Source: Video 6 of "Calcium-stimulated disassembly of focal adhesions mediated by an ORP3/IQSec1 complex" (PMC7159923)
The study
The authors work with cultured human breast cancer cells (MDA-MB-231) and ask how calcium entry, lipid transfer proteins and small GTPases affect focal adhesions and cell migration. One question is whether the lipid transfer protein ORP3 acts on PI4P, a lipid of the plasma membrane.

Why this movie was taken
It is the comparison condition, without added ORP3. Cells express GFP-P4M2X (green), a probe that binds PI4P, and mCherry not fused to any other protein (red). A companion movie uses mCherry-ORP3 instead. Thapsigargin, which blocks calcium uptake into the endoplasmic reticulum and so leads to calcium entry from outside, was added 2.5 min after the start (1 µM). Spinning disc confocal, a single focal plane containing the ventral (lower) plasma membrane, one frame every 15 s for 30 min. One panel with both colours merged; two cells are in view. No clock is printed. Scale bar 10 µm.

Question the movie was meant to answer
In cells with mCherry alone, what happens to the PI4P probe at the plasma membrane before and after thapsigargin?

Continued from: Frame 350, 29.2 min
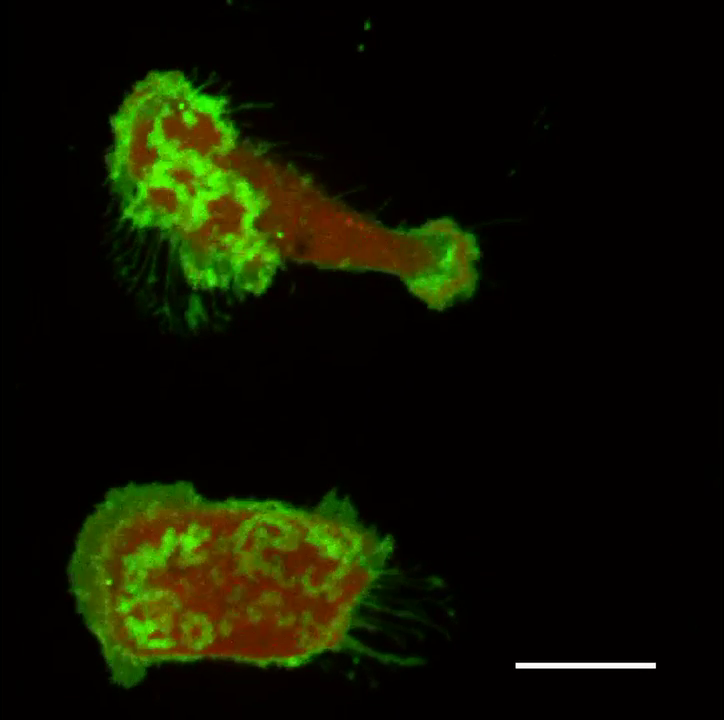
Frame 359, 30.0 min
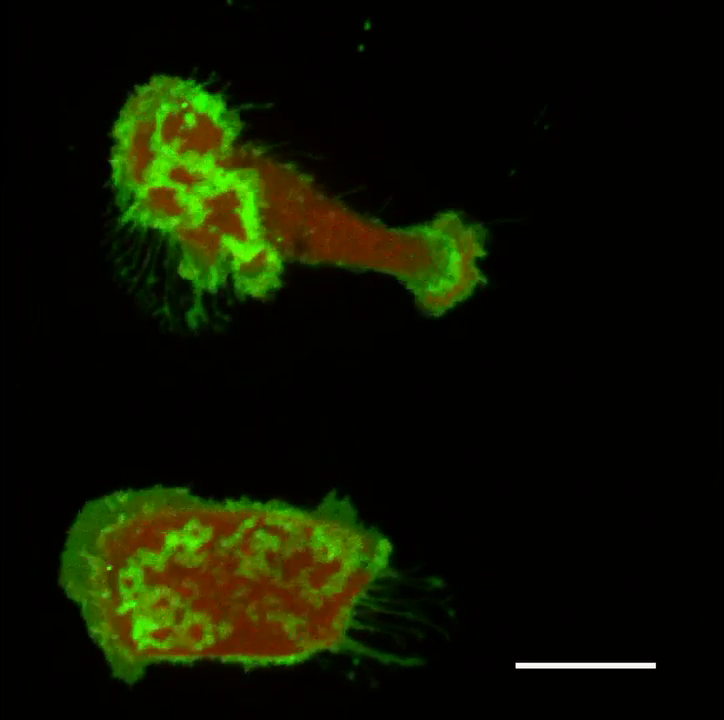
By the end, 27.5 min after thapsigargin, both cells still hold accessible PI4P at the ventral membrane. With mCherry alone, calcium entry is followed by an early P4M2X gain and then lasting rearrangement: the total probe signal of each cell in this plane ends within about 10% of its level at the drug, though on less spread membrane. Any ORP3-driven depletion would have to be judged against this, although endogenous ORP3 remains and membrane folding or settling may explain part of the pattern.

In the upper cell, P4M2X walls fuse and brighten, especially the one bordering the body by 29.7 min. Local synthesis or membrane gathering could do this. The lower front lobe rounds up around an mCherry core while the sheet beside it shrinks toward its fibres. The former rear advances about 0.5 µm and turns spiky, with a P4M2X arc behind an mCherry-rich rim, much like the original front, so it may be acting as a second front.

The lower cell's mCherry-poor front margin now advances locally by about 0.8 µm, supporting lamella rebuilding. Its larger ring breaks up by 29.5 min. At its rear the oblique edge holds still, while one corner rounds into a P4M2X-rich knob, perhaps a small ruffle or bleb.

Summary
These breast cancer cells keep accessible PI4P in the plasma membrane, which GFP-P4M2X marks; free mCherry fills the cytosol. Before thapsigargin (2.5 min), both cells are polarized and P4M2X lies along the edges and lamella. The fronts advance 0.5–1 µm, the upper cell's rear retracts about 3 µm, and its front line already brightens somewhat. Thapsigargin should empty the ER store and open calcium entry, though calcium is not measured here.

From about 3.7 min, P4M2X gathers at the ventral membrane while the diffuse signal over the cell bodies fades; the gain plateaus near 5 min. The fronts stall at the same time, then retreat as both cells contract: by about 9 min spread area has fallen by roughly a fifth in the upper cell and an eighth in the lower, probably through actomyosin contraction and altered Rho-family GTPase signalling. From 6–7 min, the front lines dim and P4M2X redistributes into patches, rings and networks that keep remodelling until 30 min. The upper cell loses its single front: from about 18 min its rear pushes out, by some 4 µm, and by 30 min it forms a fan while the original lamella shrinks. The lower cell stays broad, draws in its rear and spreads its front again late.

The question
With mCherry alone, the PI4P probe marks the edges and lamella before thapsigargin (0.0 min). Afterwards its total in this plane rises by about 10–15% (peak near 5 min), returns to its starting level by 7–8 min, and ends within about 10% of it (17.3, 25.2 and 30.0 min). Signal per area stays higher, by about 20–40%, partly because the cells shrink. The movie therefore shows no gross, lasting loss of probe in these two cells. In the single companion cell with mCherry-ORP3, P4M2X starts to fall near 6 min, halves by about 11 min and reaches about 40% by 14 min, leaving bright dots, while its spread area falls only slightly. Added ORP3 thus goes with a loss not seen here. Limits remain: few cells, no calcium readout or vehicle control, possible endogenous ORP3, focus steps at drug addition and near 6.4 min, and a steady probe that could hide faster turnover.

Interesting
1. P4M2X forms shifting networks around mCherry-rich gaps, especially at 25–30 min. The gaps hold only about 10% more mCherry but less than half the P4M2X, so focal position alone seems insufficient. PI4P domains and folded membrane both remain possible; uneven membrane can mimic clustering [PMC11217499]. Smaller patches exist before the drug, also in the companion cell. I am confident of the pattern, unsure of its cause. Test: co-image a neutral membrane marker with TIRF or interference reflection.

2. The early gain starts about a minute after the drug, as diffuse probe fades but mCherry does not. This could mean extra PI4P synthesis, PI(4,5)P2 dephosphorylation or newly accessible PI4P. Confidence is fairly good for recruitment, low for mechanism. Test: PI4KA inhibition, calcium-free medium, and simultaneous calcium and PI(4,5)P2 sensors.

3. The upper cell's former rear becomes a protruding fan with a P4M2X arc behind an mCherry-rich rim, like the original front. Calcium entry may relocate Rac activity. I am confident of the protrusion, but it is one cell and could be spontaneous. Test: Rac and RhoA biosensors in many cells, with vehicle and Orai-inhibitor controls.

